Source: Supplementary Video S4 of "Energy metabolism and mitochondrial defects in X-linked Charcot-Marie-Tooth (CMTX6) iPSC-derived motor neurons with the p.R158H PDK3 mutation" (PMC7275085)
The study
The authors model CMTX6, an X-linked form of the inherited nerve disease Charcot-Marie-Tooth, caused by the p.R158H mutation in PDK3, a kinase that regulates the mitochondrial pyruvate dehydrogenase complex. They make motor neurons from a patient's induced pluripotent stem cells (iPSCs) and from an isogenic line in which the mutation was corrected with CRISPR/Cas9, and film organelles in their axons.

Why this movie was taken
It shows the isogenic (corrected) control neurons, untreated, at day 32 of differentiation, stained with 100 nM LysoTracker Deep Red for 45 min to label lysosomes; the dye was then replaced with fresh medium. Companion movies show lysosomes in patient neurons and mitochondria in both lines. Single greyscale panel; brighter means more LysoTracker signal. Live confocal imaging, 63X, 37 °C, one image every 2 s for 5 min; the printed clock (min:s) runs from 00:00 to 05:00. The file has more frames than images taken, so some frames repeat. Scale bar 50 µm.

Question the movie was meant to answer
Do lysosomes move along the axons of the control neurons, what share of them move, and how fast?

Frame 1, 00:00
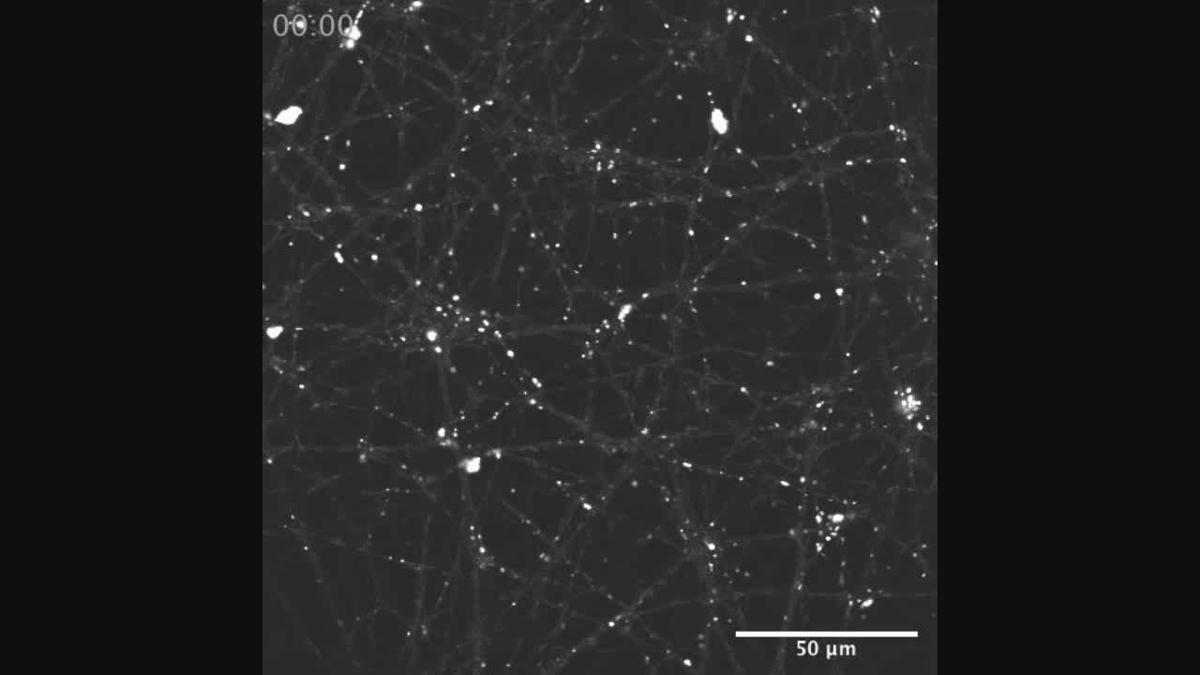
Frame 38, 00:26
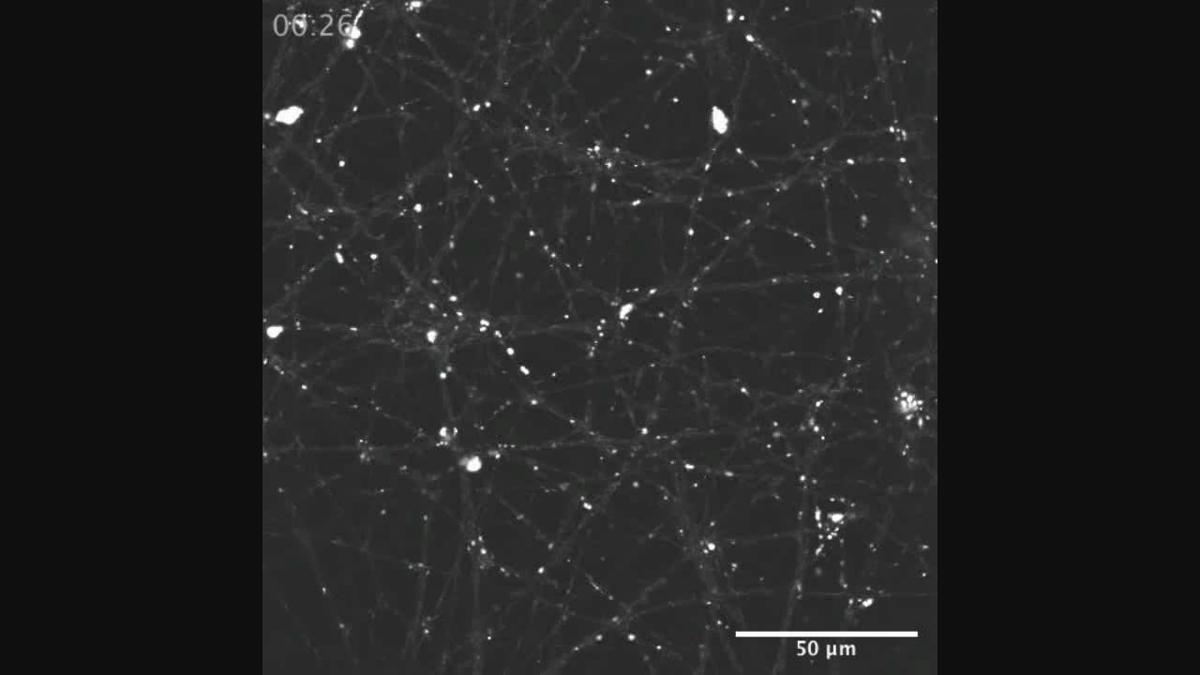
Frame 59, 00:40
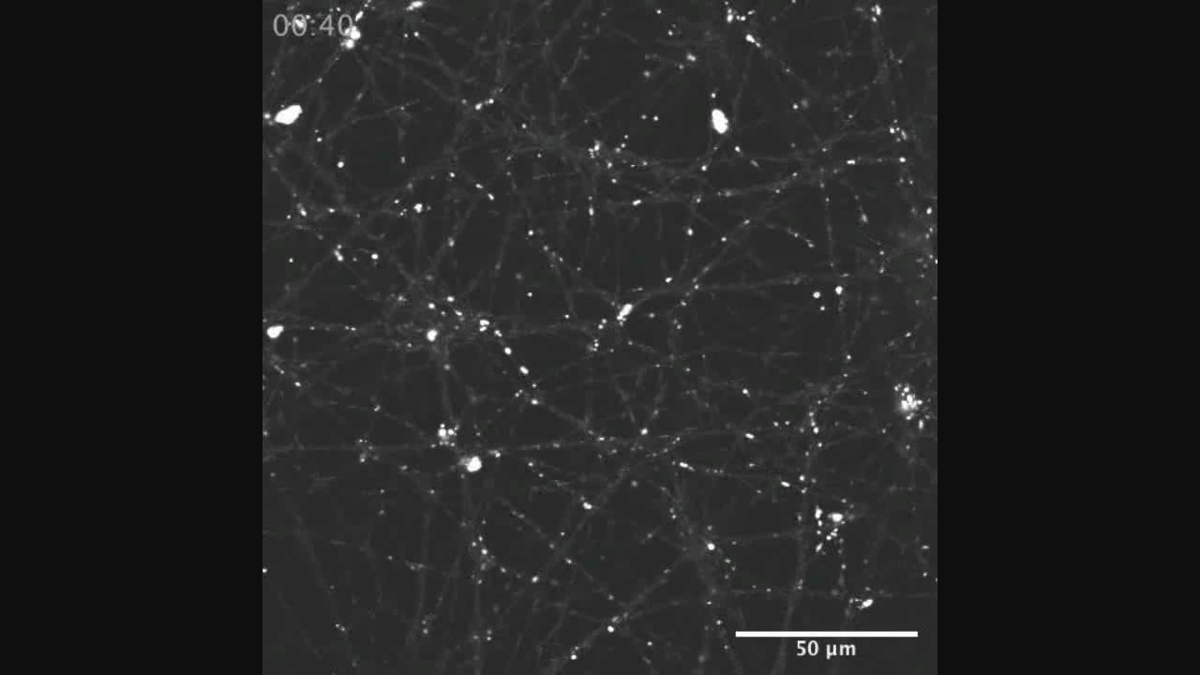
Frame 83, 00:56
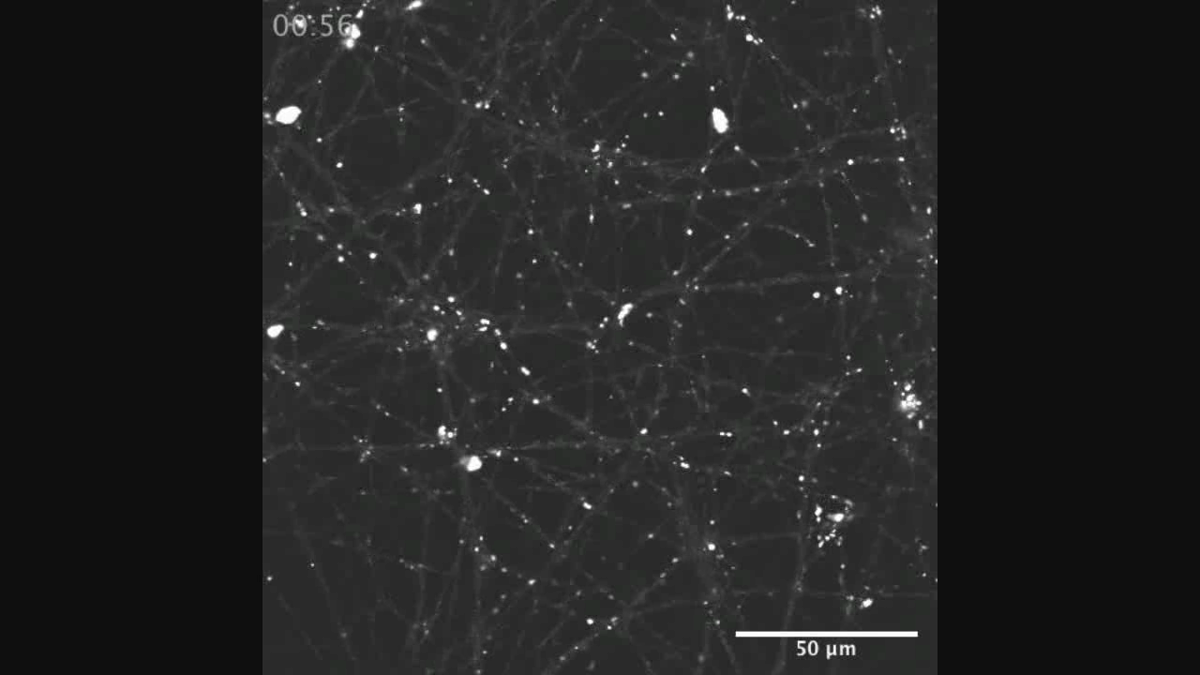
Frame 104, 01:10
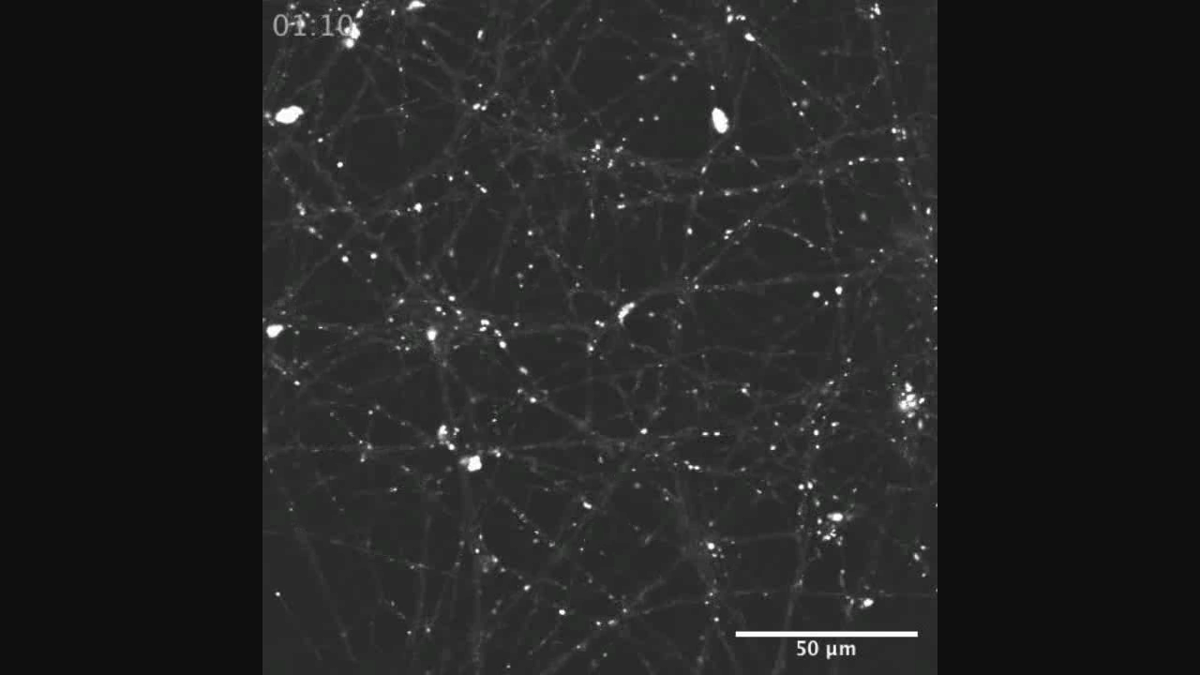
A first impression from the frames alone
Parking does not look memoryless: too many positions stay occupied for one population with one escape rate. The notes measured about 72% of bright puncta holding position over 20 s, and about a third of starting positions still occupied after 5 min. If every lysosome had the same constant chance of leaving, 0.72 compounded over fifteen 20 s windows would leave under 1%. Counting the untrackable eighth as parked would still leave only a few percent. So there are probably at least two classes, briefly paused and durably anchored, or preferred stop sites are refilled by new arrivals. A single 'percent motile' would hide this. Chance re-occupation in a dense field and the large fixed bodies could inflate the retained fraction.

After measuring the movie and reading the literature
Lysosomes that stop longer are less likely to leave
In one control and one patient movie, lysosomes that had truly stopped became about two to three times less likely to leave the longer they stayed, so a single constant leaving rate does not describe them, although part of the apparent effect comes simply from slow movers.

Lysosomes in these neurites stop and go, and the question was whether every stop has the same chance of ending. The answer is probably no, but the effect is smaller than it first appears.

The first reader's numbers are roughly right: 70% of bright positions are occupied after 20 s and 26% after five minutes at the loosest radius. They are a poor measure of parking, however. Chance traffic along an axon fills about 12% of positions, and only 24 of 325 starting puncta remain unbroken in a fixed circle, or 55-60 of 325 if slow creep is followed.

I therefore measured stops that began in view. Over all 2213, the leaving rate falls five-fold with age. The decisive control went against using this: simulated lysosomes with a single leaving rate but a wide range of run speeds produce falls of 2.1- to 4.7-fold in 6 of 6 runs, with equally large fit penalties. Slow movers masquerade as short stops, so the reader's two-population argument cannot rest on the raw curve.

Restricting to stops that were nearly still at first removes that artefact in simulation (0.71-1.20 in 9 of 9 runs) but not in the movie. Among 586 such stops the rate drops from 0.0275 to 0.0115 per s, a ratio of 2.39 (1.84-3.01), in 9 of 9 parts of the field. Following creep raises it to 2.87. The patient movie gives 2.01 (1.51-2.57) in 430 stops, 8 of 9 tiles. Varied creep with one rate reaches at most 1.62, while a simulation with two rates gives 2.0-3.7. The weakest patient subsets overlap the most generous one-rate model, and each simulation is a single seed.

What is seen is this declining rate in one field of each line. Its cause is untested. Two classes and a continuous spread fit equally well. Refilling of favourite sites is not shown: of 98 sites reoccupied after a long stop, 63 lead back along one continuous track, so a creeping or wobbling organelle is the commoner reading. The dye cannot separate axons from dendrites or identify individual organelles.

The paper reports only a mobile/stationary split by a 10 um cut, and the two supplement pages that open contain nothing on dwell. Short and long lysosome stops are already distinguished in dendrites, with a proposed tether. This is an expected property in a further system. Its use is as a warning: percent motile depends on observation time, and slow movers must be removed before dwell curves are read as classes.

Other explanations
1. Slow movers counted as short stops: shown able to create the whole raw effect (6 of 6 simulations, ratios 2.1-4.7), but not the near-still effect (0.71-1.20 against 2.39 and 2.01). As the complete explanation, about 15%.
2. One rate with differing creep: 12 of 12 readings at or below 1.62, against real lower bounds of 1.33-2.54. The ranges overlap for the weakest patient subsets, so not fully excluded; about 10%.
3. Exactly two classes, paused and anchored: not separable from a continuous spread. Lomax is within about 5 AIC units of two exponentials in all near-still subsets.
4. Preferred sites refilled by new arrivals: sites left after 60 s or more are reoccupied at 40-60 s in 33% against 16% on nearby axon (patient 30% against 14%). But following from the last position, 63 of 98 reoccupations lead back along one continuous track, 12 follow elsewhere and 23 are lost (patient 43, 7, 21 of 71). At most 35 of 98 could be new arrivals; not shown. After short stops most tracks are lost (69 of 122), so that case is undecided. About 10-15% as an important contributor. Linking in crowded places can also switch identity.
5. Chance reoccupation: about 12 of the 27 occupancy points along axons. It inflates occupancy, and cannot by itself explain the sparse-region hazard fall.
6. Large bodies and clusters: large bodies excluded, sparse regions keep the effect (2.1-3.1), but most whole-movie residents are in dense regions (17 of 24).
7. Bleaching, focus, drift: flat intensity, drift corrected; focus loss of individual organelles not testable.

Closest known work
Nearest: PMC6669925 (opened). Lysosomes in dendrites of rat hippocampal neurons, including LysoTracker imaging, are sorted into pausing (<1 min), stationary (>=1 min) and moving, with pause-duration curves and myosin Va as a tether for long-term stalling. Same: short and long stops of neuronal lysosomes. Left as new: only a hazard test with one-rate controls in human iPSC motor-neuron cultures; no new mechanism.
PMC10035772 (opened): axonal neurofilaments leave biphasically, with short on-track and long off-track pauses; same kinetic argument, other cargo, far longer times.
PMC13619133 (opened): neuronal lysosomes alternate stationary, diffusive and processive phases, and are mostly not processive.
PMC6579510 (opened): axonal mitochondria have pause classes with different decay constants.
PMC3103415 (opened): synaptic vesicle precursors share and revisit pause sites.
PMC8774281 (opened): heavy-tailed run lengths of lysosomes in non-neuronal cells.
PMC10576257 (opened): axonal lysosome pause duration compared in human iPSC-derived forebrain neurons.
PMC12937800 (opened): pauses of secretory vesicles as active states.

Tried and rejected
Raw 5-fold hazard fall and dAIC -563 as proof: rejected, since one rate plus slow movers gives 2.1-4.7 and -391 to -544. First simulation with fast movers only: too easy a control. Two discrete classes: not separable from a continuum. Refilling of preferred sites: 63 of 98 are one continuous track, and no sharp peak of new stops at old sites (its moving control is biased). Brightness or density as sole cause of the raw fall: all terciles fall, but the slow-mover caveat applies there too. Fixed-circle occupancy as a measure of parking: rejected, since creep breaks stops and traffic fills in. Patient-control difference: not tested; one field each.

